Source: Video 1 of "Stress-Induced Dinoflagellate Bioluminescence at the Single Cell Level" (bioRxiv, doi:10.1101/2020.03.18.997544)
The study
The authors use micropipettes to apply controlled fluid jets or direct indentation to single cells of the marine dinoflagellate Pyrocystis lunula, and measure how light production relates to the mechanical stimulus.

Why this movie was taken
It is cited where the text describes preparing and positioning cells before measurement. Cells are non-motile, about 40 µm across and 130 µm long, with a rigid, crescent-shaped outer wall; at night the chloroplasts lie in the cytoplasmic core. Experiments were done in hours 3-5 of the night phase, in a 500 µL chamber reached by two opposing glass micropipettes on micromanipulators: one holds the cell by aspiration, the other delivers the stimulus. The view is a single greyscale panel that looks like transmitted light, from an inverted microscope with a 63x water-immersion objective and an sCMOS camera. No dye or fluorescent marker is mentioned. There is no printed clock or scale bar; the frame interval is not given, and about half the frames are repeats. The video's own caption gives only its number.

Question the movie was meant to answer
How is a single cell handled and positioned with the micropipettes before light measurements?

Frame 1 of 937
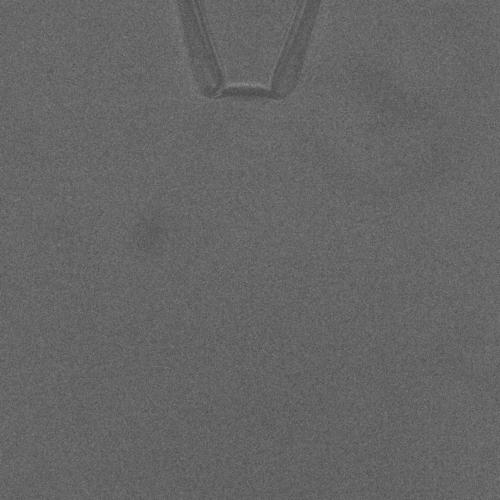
Pyrocystis lunula is a non-motile marine dinoflagellate that answers mechanical disturbance at night with a flash of light. Its rigid, crescent-shaped wall encloses a thin layer of cytoplasm around a large vacuole. From other work on dinoflagellates, deformation is thought to excite the membrane and raise cytosolic calcium. A resulting action potential at the vacuole membrane lets protons into the scintillons, small light-emitting organelles, and the acid activates luciferase to oxidise luciferin. At night the chloroplasts retreat to the cell core, while the scintillons spread toward the periphery. The flash probably startles grazers or exposes them to their own predators.

The study asks how much light a known fluid stress or wall indentation releases from one cell. That requires holding the cell still without setting off the response beforehand, since capture is itself a mechanical stimulus.

At this moment no cell is in focus. Only one glass micropipette has entered, its thick walls tapering to a blunt, open mouth with nothing aspirated onto it. The broad mouth suggests that this is the holding pipette, though the frame cannot prove it. The faint diffuse shadows nearby could be out-of-focus material, but they cannot be identified as cells. The system is therefore in its state before capture, and the frame says nothing yet about any cell's response.

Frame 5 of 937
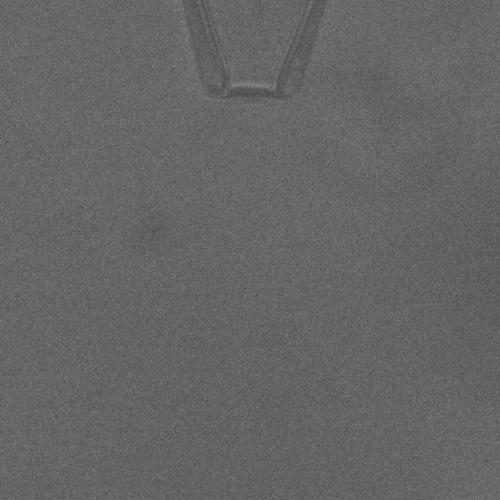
No cell has been captured yet, so no dinoflagellate is visibly bearing load and the mechanosensory pathway cannot be judged from these frames. The pipette's open mouth remains empty after a sideways shift of about 2 µm, judged against the known cell length, which is probably a micromanipulator adjustment or vibration.

A faint, broad darkening appears at the edge of the field, to one side of the pipette, only at the end of the interval, so whatever casts it has arrived suddenly. It could be a cell lying well outside the focal plane and coming into view. A P. lunula cell packed with chloroplasts would absorb and scatter enough transmitted light to cast such a shadow. With no wall outline or crescent shape resolved, though, a defocused second pipette or another object fits equally well. If it is a cell, its own swimming cannot explain the movement, because this stage is non-motile; stage movement, fluid drift or suction toward the pipette would have to bring it in.

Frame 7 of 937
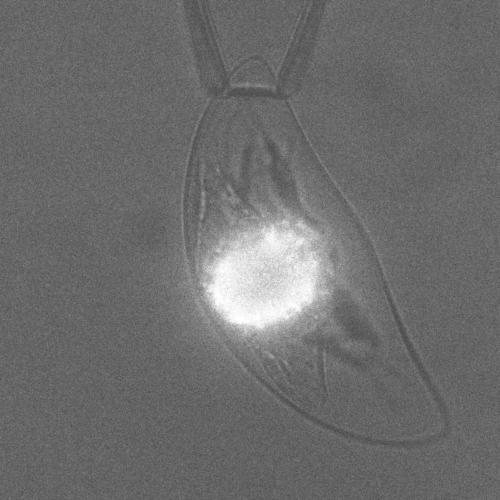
A single P. lunula cell is now held by aspiration, with one end of its crescent drawn into the pipette as a small dome. This confirms the pipette as the holder. The rest of the wall keeps a smooth, continuous outline with no obvious collapse, as expected if its stiffness carries the suction load. The approach is not visible, so the cell was captured very quickly or the movie skips that part, and the earlier edge shadow cannot be linked to it.

Fine strands run from the dense core toward the periphery, probably cytoplasm crossing the large vacuole. The core matches the night position of the chloroplasts, but it is intensely bright, so my earlier expectation that they would mainly darken the image does not fit here. Chlorophyll autofluorescence is a plausible cause, and strong scattering is another. Bioluminescence triggered by capture is also possible, but one frame cannot show whether the brightness rises and decays like a flash.

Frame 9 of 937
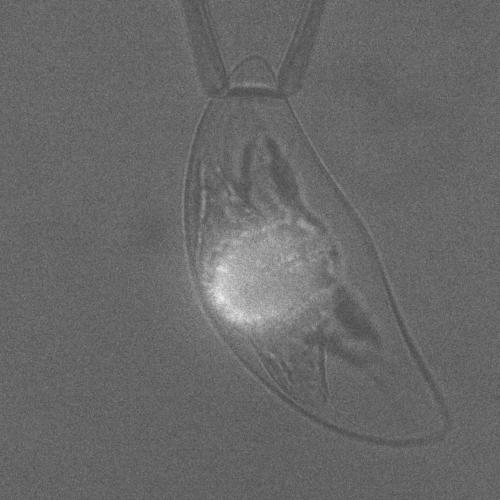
The held cell's light output has dropped sharply, which best fits the falling phase of a bioluminescent flash and makes capture the likely trigger. The wall, cytoplasmic strands and background barely change while the core dims, arguing against a lamp change, a focus shift or chloroplast movement. Steady scattering or autofluorescence alone would not fade this way. The rise was not captured, and no time can be given without the frame interval.

The dimming is uneven: most of the core has faded, while its margin nearest the adjacent wall still glows. Scintillons there may be denser, have fired later or be decaying more slowly. In other work, a flash ends as acidification passes and luciferin is used up, though neither is visible here.

My earlier description of scintillons spread to the periphery needs qualifying, because most visible light comes from the core region. If this is a flash, handling has already spent some of the cell's capacity before any measured stimulus.

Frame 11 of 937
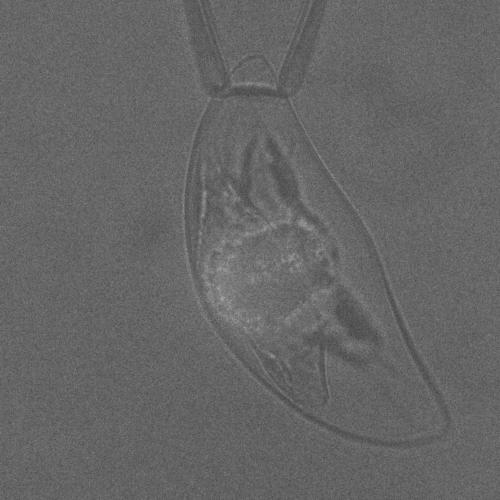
The cell's flash is now almost over: the glow that lingered at the core margin beside the wall has sunk to a faint, grainy trace, and the rest of the core is close to background. All parts of the core have now dimmed in step, each keeping only about 30% of the light it had just before, so the margin stays ahead only because it started this phase brighter. Scintillons there have therefore probably fired later or held their peak longer, since a slower final decay would have widened the difference. A denser population could also contribute. Underneath, the scintillons are probably returning toward neutral pH as protons are removed, while some luciferin has been consumed.

With the light going, the core appears as a granular body with a textured rim, probably chloroplasts and other organelles packed around a smoother interior that could include the nucleus. Its intense brightness at capture was thus a passing emission, not its resting appearance. The strands, wall and aspirated dome persist, so the cell shows no sign of rupture or collapse. Whether it can flash again, or has adapted to the steady suction, cannot yet be judged.

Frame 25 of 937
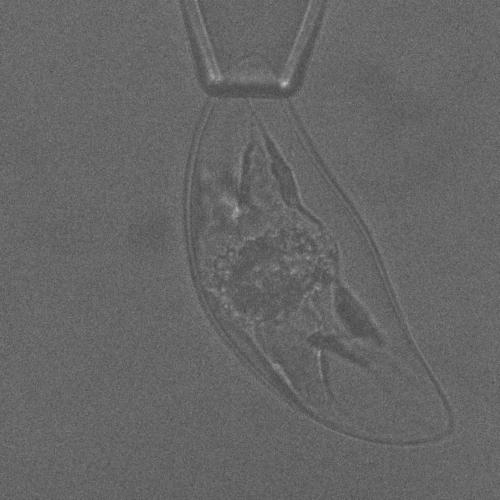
The cell finishes its flash and then stays dark while still held. The last glow fades first, leaving the core darker than its surroundings, and it does not brighten again. Tightly packed chloroplasts absorbing the transmitted light would explain this, in line with their night position. My earlier description of the core's interior as smooth and near background needs correcting: residual emission was probably filling in that absorption.

Suction appears to continue without a second flash. This fits a mechanosensory pathway that responds to rapid deformation more than to constant load, as proposed for this species, but a refractory period or spent luciferin would look the same.

The newly sharp granules around the core and the crisper strands come mainly from a focus change, since the pipette rim and aspirated dome alter together with them. They need not mean that organelles moved. The granules could be chloroplasts or other organelles, and the wall still shows no collapse.

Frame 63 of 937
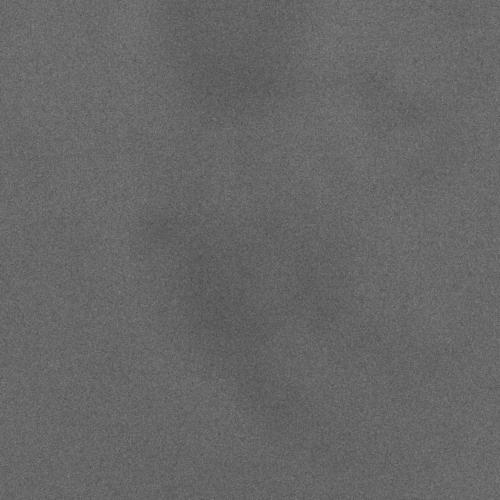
The cell shows no second flash during this interval, while it and its holding pipette leave the focal plane together and then begin to return. Pipette rim, wall and strands blur in step until almost nothing can be traced, and now two faint shadows reappear in their former arrangement, one for the pipette and one along the cell body. The cell therefore probably remains held. Either the pipette is carrying it vertically, perhaps clear of the chamber floor, or the focus is being swept; the frames cannot separate these.

If the cell was moved, the drag was too gentle or slow to trigger it, or it was still refractory. A full flash should have raised a broad glow even out of focus, but a weak one could be missed. Lost detail says nothing about wall or organelle health.

The faint smudges beside the cell stay put as it blurs, so the nearby shadows I first considered as possible material are probably fixed marks in the optics.

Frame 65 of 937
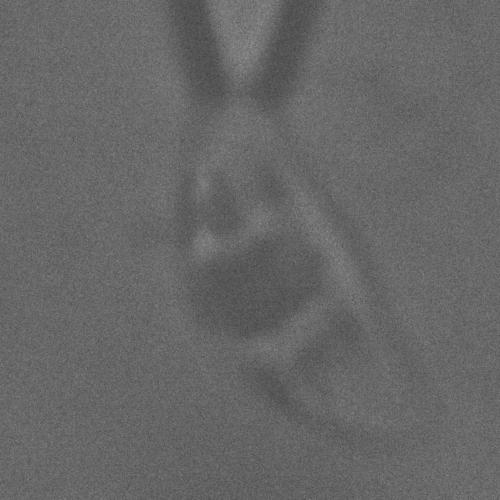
The cell is still on the holding pipette and still dark, which settles the doubt from the blurred interval: its tapered end meets the pipette mouth, and the body extends away as before. Between neighbouring frames the cell and holder seem to cross the focal plane and come partly back into view on its other side, because the edge contrast of the pipette is now the reverse of the earlier blur. Either the cell or the focal plane moved quickly, or some footage is missing. A fast lift would have been another mechanical stimulus, yet no broad glow accompanies it. The capture glow stayed traceable over several frames, so a flash of that size would probably have shown. That fits a cell that is refractory, or one moved along with the surrounding water and little deformed.

The core again appears as a compact, darker body, about twice as dark as it was in focus. Tightly packed chloroplasts probably absorb some of the transmitted light, but the same core almost vanished when blurred on the other side of focus, so refraction by the cell must add to it. Small brighter patches on its pipette-facing side could be a trace of luminescence, but light bent by defocused organelles and strands is likelier, since the wall carries similar bright bands. The outline shows no gross collapse, though it is too blurred to exclude small dents.

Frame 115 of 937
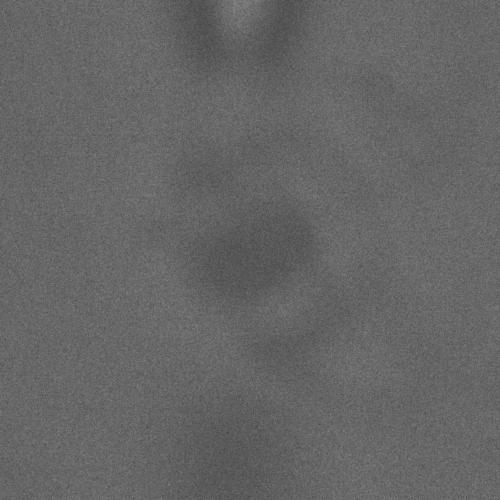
The cell stays dark while its holder carries it, and a second object approaches from the side opposite the holding pipette. Core and pipette mouth stay together through the interval and late on are drawn back by several micrometres, away from the newcomer, so the cell very probably remains attached, though the contact itself is too blurred to see. The new broad shadow beyond the cell's far side deepens steadily. It is probably the stimulating pipette being brought into opposition, still far from focus; no contact or fluid jet can be seen.

With focus lost, the wall and strands nearly vanish but the core remains a compact dark body. Absorption by tightly packed chloroplasts probably contributes. The core looked much paler when blurred on the other side of focus, however, so refraction matters too and the darkness alone does not measure how tightly the chloroplasts are packed. Its steady outline shows no sign of their dispersing.

No glow accompanies these movements. Gentle transport may deform the membrane too little to trigger calcium signalling, but refractoriness or depleted luciferin after the first flash remains possible, and a weak emission could be missed.

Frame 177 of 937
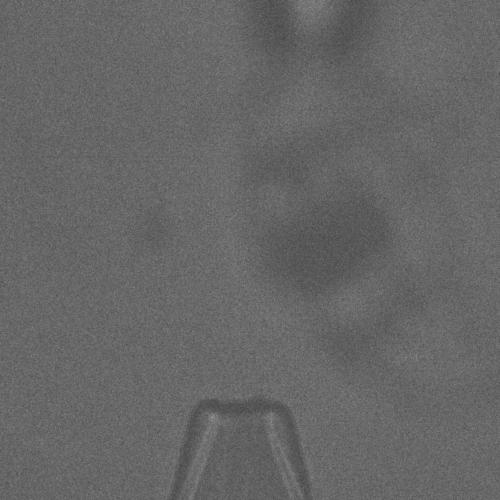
The cell stays dark while the second pipette is brought into the chamber opposite its holder. The broad shadow beyond the cell sharpens into an open glass mouth, confirming my earlier guess that it was the stimulating pipette. Because the cell and holder stay blurred while this tip becomes sharp, the tip lies at a different depth and is not pressing on the wall.

Late in the interval the holder and the cell's core shift sideways together by about the same distance, while the new pipette barely moves. The cell therefore remains attached and is being repositioned. Its chloroplast-packed core keeps its size and orientation, so neither the cell's turning on the holder nor organelle dispersal is evident.

The slow sideways drag and any flow from the arriving tip probably strain the membrane too little or too gradually to trigger a flash. Refractoriness or depleted luciferin remains possible, and a weak emission could be lost in the blur.

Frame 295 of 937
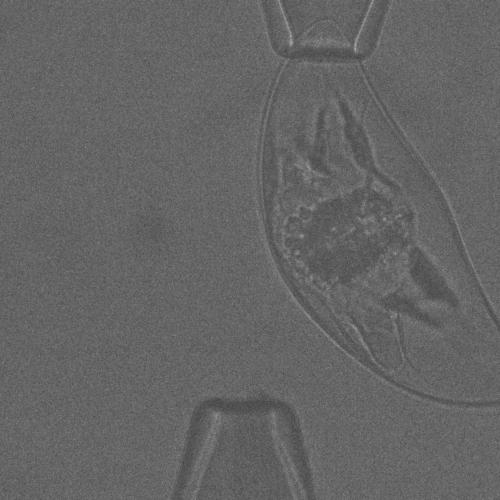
The cell comes into nearly the same plane as the stimulating pipette, still dark and still held. It stays a blurred shadow for most of the interval, then its wall and interior resolve late, while the opposing tip changes focus only slightly. The cell and holder therefore probably moved vertically; a focus sweep alone would have blurred that tip too. Open water still separates it from the wall.

The aspirated dome is confirmed, and the smooth outline shows no dent or rupture, so the wall has carried the suction through transport. Granules, probably chloroplasts or other organelles, rim the dark core, and strands radiate toward the wall. Dark elongated bodies also lie beyond the core, probably thick cytoplasm or chloroplasts outside the main cluster, so my account of a single compact pack was too simple.

No glow is visible in the frames around this move, but a brief flash between them, refractoriness or spent luciferin cannot be excluded.

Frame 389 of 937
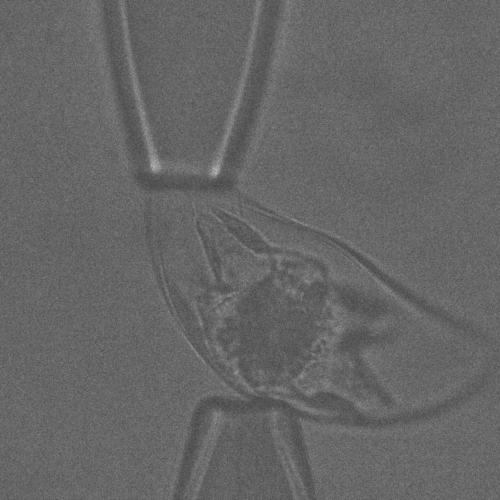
The cell is carried onto the stimulating pipette and pivots against it, yet stays dark in these frames. It first travels with its holder without changing orientation. Once its convex wall reaches the tip, the holder keeps moving and the free end swings away from the opposing pipette. That turn about the held end is best explained by contact rather than flow. The wall now runs almost flat across the tip, with a slight kink, so it is probably being pressed locally, though overlap in depth could mimic a shallow dent.

The chloroplast-packed core looks rounder and lies close to the contacted wall. Cell tilt or roll could explain this as well as compression. Strands still link it toward the held end, and no rupture is evident.

The lack of visible light fits loading too slow to trigger calcium signalling, although refractoriness, depletion or a missed flash remains possible. Holder focus changes late, hiding the aspirated dome, so its disappearance need not mean release.

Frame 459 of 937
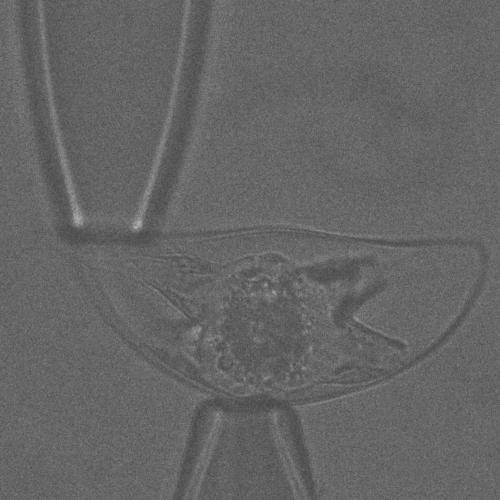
The holder swings the cell broadside onto the opposing pipette, and the cell stays dark in these frames. The holder moves sideways and closer while the other pipette stays put, so the convex wall near the core becomes the pivot and the free tip swings into view. The cell also turns relative to the holder, so the aspirated end is acting as a hinge. The blurred rim hides whether it is still sealed or merely pushed along.

The strands, dark bodies and outer wall turn together by roughly 30 degrees. The core therefore seems mechanically tied to the wall through its cytoplasmic strands, with no sign of streaming or chloroplast dispersal. The persistently rounded core makes strong compression less likely than the tilt I also considered.

The wall shows no rupture, and any dent at the contact remains slight. Stiff-wall rotation probably relieves some load that would otherwise indent the cell, which may help explain the darkness, alongside refractoriness or spent luciferin. The turn could prepare for indentation or transfer between pipettes; neither is yet visible.

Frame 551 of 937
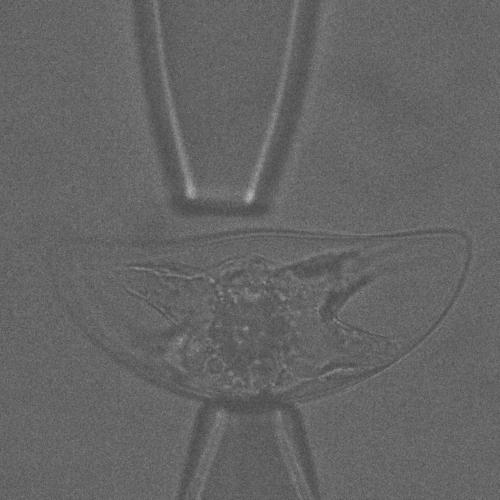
The cell changes hands: the original holder lets go of its tapered end, and the opposing pipette now holds it by the convex wall beside the core. Midway the cell rocks abruptly about that second mouth, its free end swinging by roughly 3 µm and then partly back, while both pipettes stay almost still. A switch in suction at one of the grips would best explain this, though pressure is not reported. When the first pipette then backs away, open water appears between glass and wall, yet the core shifts by less than half a micrometre, so suction at the second mouth is probably carrying the cell, although no aspirated dome is resolved. My label of that second pipette as the stimulator now looks wrong. The freed one then moves about 40 µm sideways to face the flatter wall near the core, as expected if it will deliver the jet or indentation.

The cell stays dark through the rocking, the grip change and the release. Local unloading may be too gentle to trigger calcium signalling; refractoriness or spent luciferin remains possible. The strands and core keep their arrangement and the wall shows no rupture, but the released end is too blurred to reveal any lasting dent.

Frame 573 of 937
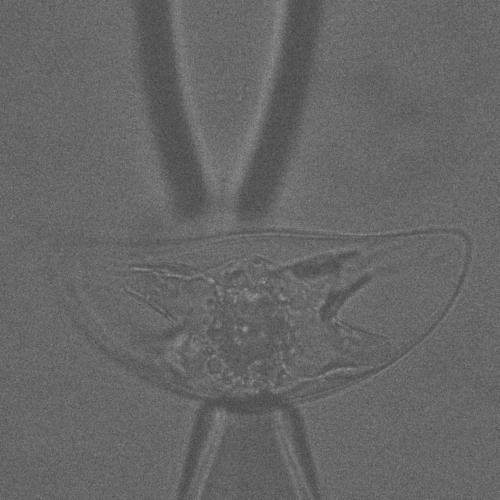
The cell rests on its new holder, dark and apparently undisturbed, while the freed pipette is moved up or down beside it. That tip loses focus, sharpens, then blurs again with reversed edge contrast, so it crosses the plane of focus while the cell stays nearly in focus. The pipette is therefore moving in depth, probably to find the cell's mid-plane. The cell does not follow it, which strengthens the reading that the grip has fully transferred.

Open water still separates the tip from the wall facing it, although the gap narrows slightly. The wall shows no dent, and nothing indicates a jet, so the measured stimulus has probably not begun. The small flows from this movement probably strain the membrane too little to trigger calcium signalling, with refractoriness or spent luciferin still possible.

The strands and core keep their positions, with no sign of streaming or chloroplast dispersal. The slightly crisper core granules and altered outline of the tapered end fit a small tilt or focus change.

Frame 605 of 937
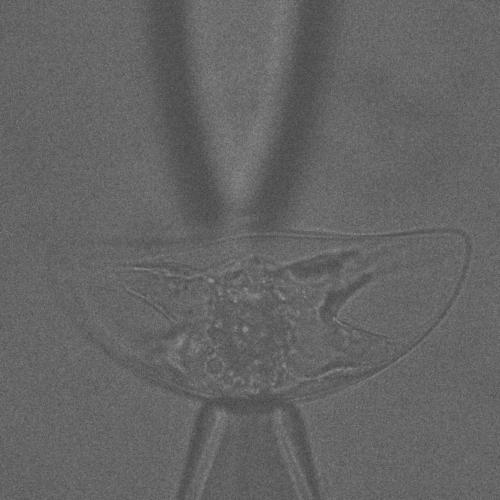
The cell stays dark and firmly seated on its new holder while the freed pipette is aligned against the flatter wall beside the core. The tip blurs, backs off slightly, then returns with a small sideways shift and ends nearer the wall than before. Its blurred rim almost meets the outline, but it lies at another depth, so contact cannot be claimed. The wall keeps its gentle curve with no dent, and the cell does not recoil, as it might under direct contact or a strong jet.

This looks like targeting of the wall near the core rather than stimulation. Any water displaced by the tip has probably strained the membrane too little or too slowly to raise calcium, although refractoriness or spent luciferin remains possible.

The strands, dark bodies and core keep their arrangement. A round vesicle-like body at the core's edge becomes clearer as the far tapered end fades, which fits a slight tilt or focus change rather than organelle movement.

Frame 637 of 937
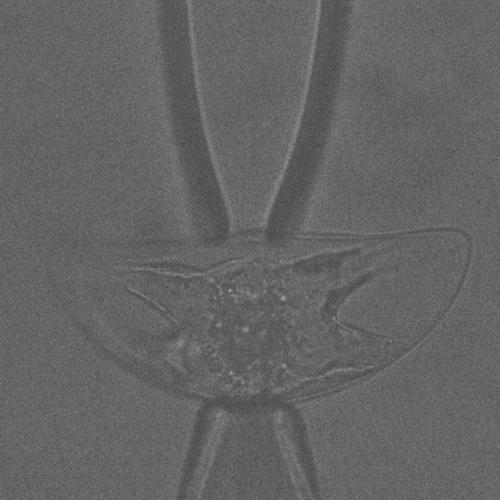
The dark cell now appears lightly sandwiched between the two pipettes. The freed one first advances until its blurred rim overlaps the flatter wall, then comes up or down toward the cell's plane, its mouth sharpening across the wall beside the core. The shallow arch of wall seen within that mouth has the height it had before the glass arrived, so it is the cell's natural curve. The wall therefore shows no sign yet of being drawn in by suction or pressed inward, and a rim overlapping it in depth cannot be told from true contact.

As the tip sharpens, the cell shifts subtly: the vesicle-like body loses clarity while the strands toward the blurred tapered end become crisper. A small roll or tilt from contact would explain this better than organelle movement, since the core and strands keep their arrangement, though a slight focus change is not excluded.

No inward dent or glow appears. Any load is probably too small or slow to trigger the calcium signal, with refractoriness or depletion still possible.

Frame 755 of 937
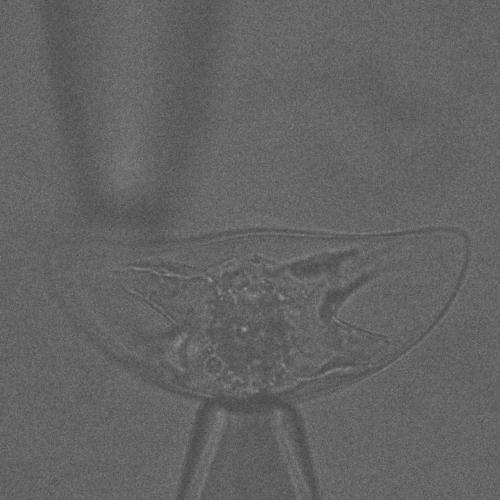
The freed pipette presses briefly on the flatter wall and then lets go, and the cell stays dark on its holder throughout. As the glass comes into focus against the wall, the shallow arch beside the core flattens, by perhaps 2-3 µm at its crown, and the cell's sharply seen rounded end fades. Once the tip backs off, the arch, that end and the vesicle-like body all return while the holder looks unchanged. The cell was therefore probably tilted by contact and swung back, pivoting on its grip. The flattening may be partly that tilt and partly a shallow elastic dent, and its full recovery shows that the wall was not permanently bent.

The tip then slides along the wall, first toward the rounded end and then toward the blurred tapered end, withdraws, passes through the focal plane and finally goes far out of focus, so it is being raised or lowered. This looks like repositioning or alignment, with no sign of a jet. Slow, reversible loading may strain the membrane too little to trigger calcium signalling, though refractoriness or spent luciferin remains possible. The core and strands keep their arrangement, with no rupture.

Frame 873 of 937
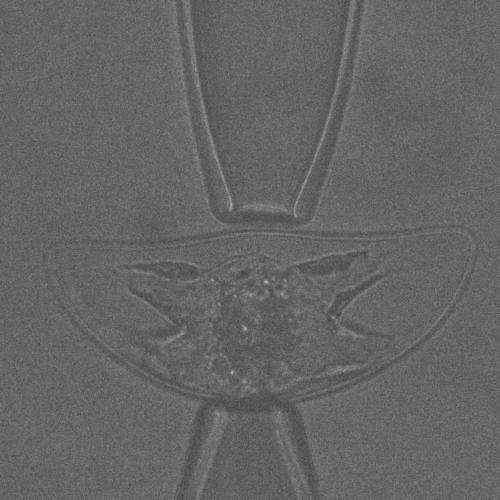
The cell is levelled on its holder and stays dark. The freed pipette reaches across the tapered end that had lain out of focus, and as the glass nears the focal plane, that end sharpens while the holder looks unchanged. The best reading is that the glass pushed the end up or down, pivoting the rigid cell about its suction grip. Unlike the earlier tilt, which swung back, this one persists after the glass leaves, so the grip can hold a new angle.

With the cell level, dark arms extend from both sides of the core. They are probably thick cytoplasm or chloroplasts between vacuole-filled spaces, and their earlier lopsidedness came largely from tilt. The "tapered" end is actually blunt, and its wall shows no obvious lasting dent from the first grip.

The pipette then sharpens and advances to face the wall beside the core, opposite the holder. A narrow gap remains, with no dent or evidence of a jet. Slow rotation probably strains the membrane little, though refractoriness or spent luciferin remains possible.

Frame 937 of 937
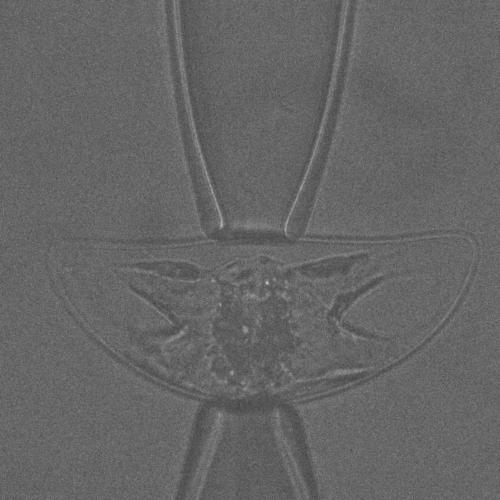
The freed pipette closes the last gap and meets the wall beside the core, so the cell ends the movie dark and apparently pinned between two opposed mouths. The tip advances early, then stops at the wall with only small sideways adjustments. The shallow arch that faced it flattens to a nearly straight line on either side of the glass, probably because the wall is pressed inward by a few micrometres at most. The rim hides the wall directly beneath it, and a slight tilt could contribute. A pale crescent inside the mouth was already there before contact, so it is probably the rim's own optics and no evidence of suction or a jet.

The core, dark arms and strands barely move, so the stiff wall and the holder take up the load. The study links flash strength to both the size and speed of deformation, so this slow, shallow press may stay below threshold, though spent luciferin or refractoriness after the capture flash remains possible. The cell is now positioned for a defined stimulus, but the movie ends before any clear one.

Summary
*Pyrocystis lunula* is thought, from other work, to turn rapid deformation into light: membrane excitation raises calcium, and a vacuolar action potential then acidifies the scintillons. No frame interval is given, so times are frame numbers.

The holder is empty until about frame 5. By frame 7 a cell is held by one end and its core is bright. The glow fades steeply to frame 11 and is gone by about 21, which best fits a flash triggered by capture. No later flash is visible. The cell is carried by its holder (63–177), brought level with a second pipette (295) and pivoted broadside against it (389–459). It rocks abruptly on the second mouth (507–515), and by 551 that pipette holds it by the convex wall. The freed pipette then presses lightly and lets go (641–675), levels the cell (785–873) and finally meets the opposite wall, flattening it by about 2 µm (937). The wall never ruptures, and the core and cytoplasmic strands keep their arrangement. The later darkness fits slow, shallow loading, refractoriness or partly spent luciferin.

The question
The movie answers the positioning part clearly and the whole question partly. One pipette holds the cell by an end (7, 25), and the cell is brought into the plane of a second pipette (295). Pressing against that mouth turns it broadside (389–459), and its convex wall beside the core passes to the second pipette (551, 573). The freed pipette then levels the cell and is centred on the flatter wall, opposite the grip (873, 937). This hand-over gives a repeatable geometry, with the core between the two mouths. The movie does not show the approach at capture, suction pressures, timing, or any jet or deep indentation. The freed pipette's role as stimulator is therefore inferred.

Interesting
1. Capture probably triggers a flash (7–11), followed by darkness through later handling. Measurements may thus start from a cell with slightly reduced capacity. One flash alone is unlikely to exhaust it: in the study's Video 3, a cell pushed repeatedly flashes eight times, the second almost as brightly as the first, before fading out. Slow, gentle loading therefore looks a better explanation for the darkness than exhaustion, though recovery time here is unknown. I am fairly confident of the flash, less so of its consequence. Test: record with the lamp off from before capture, then apply identical stimuli after varied rests.

2. The flash comes from the core region, as in the study's other movies, although scintillons are reported to lie peripherally at night (PMC7084563). Its margin nearest the wall lags between frames 7 and 9, yet from 9 to 11 all regions fade in step. Scintillons there may therefore fire later or hold their peak longer, rather than shut off more slowly. Confidence is low, because the rise is missing, a few of the brightest points are saturated and some light is out of the plane. Test: high-speed luminescence imaging, with luciferin autofluorescence mapping scintillons beforehand.

3. The core, dark arms and strands turn with the wall and keep their layout from frame 25 to 937, apart from changes explained by tilt. This suggests that the cytoplasm is anchored, probably by cytoskeleton; in this species actin is needed for chloroplast movement (PMC11588079). Such links could carry wall strain inward. Confidence is moderate for anchoring, low for a signalling role. Test: disrupt actin or microtubules, then compare core displacement and flash threshold under the same indentation.

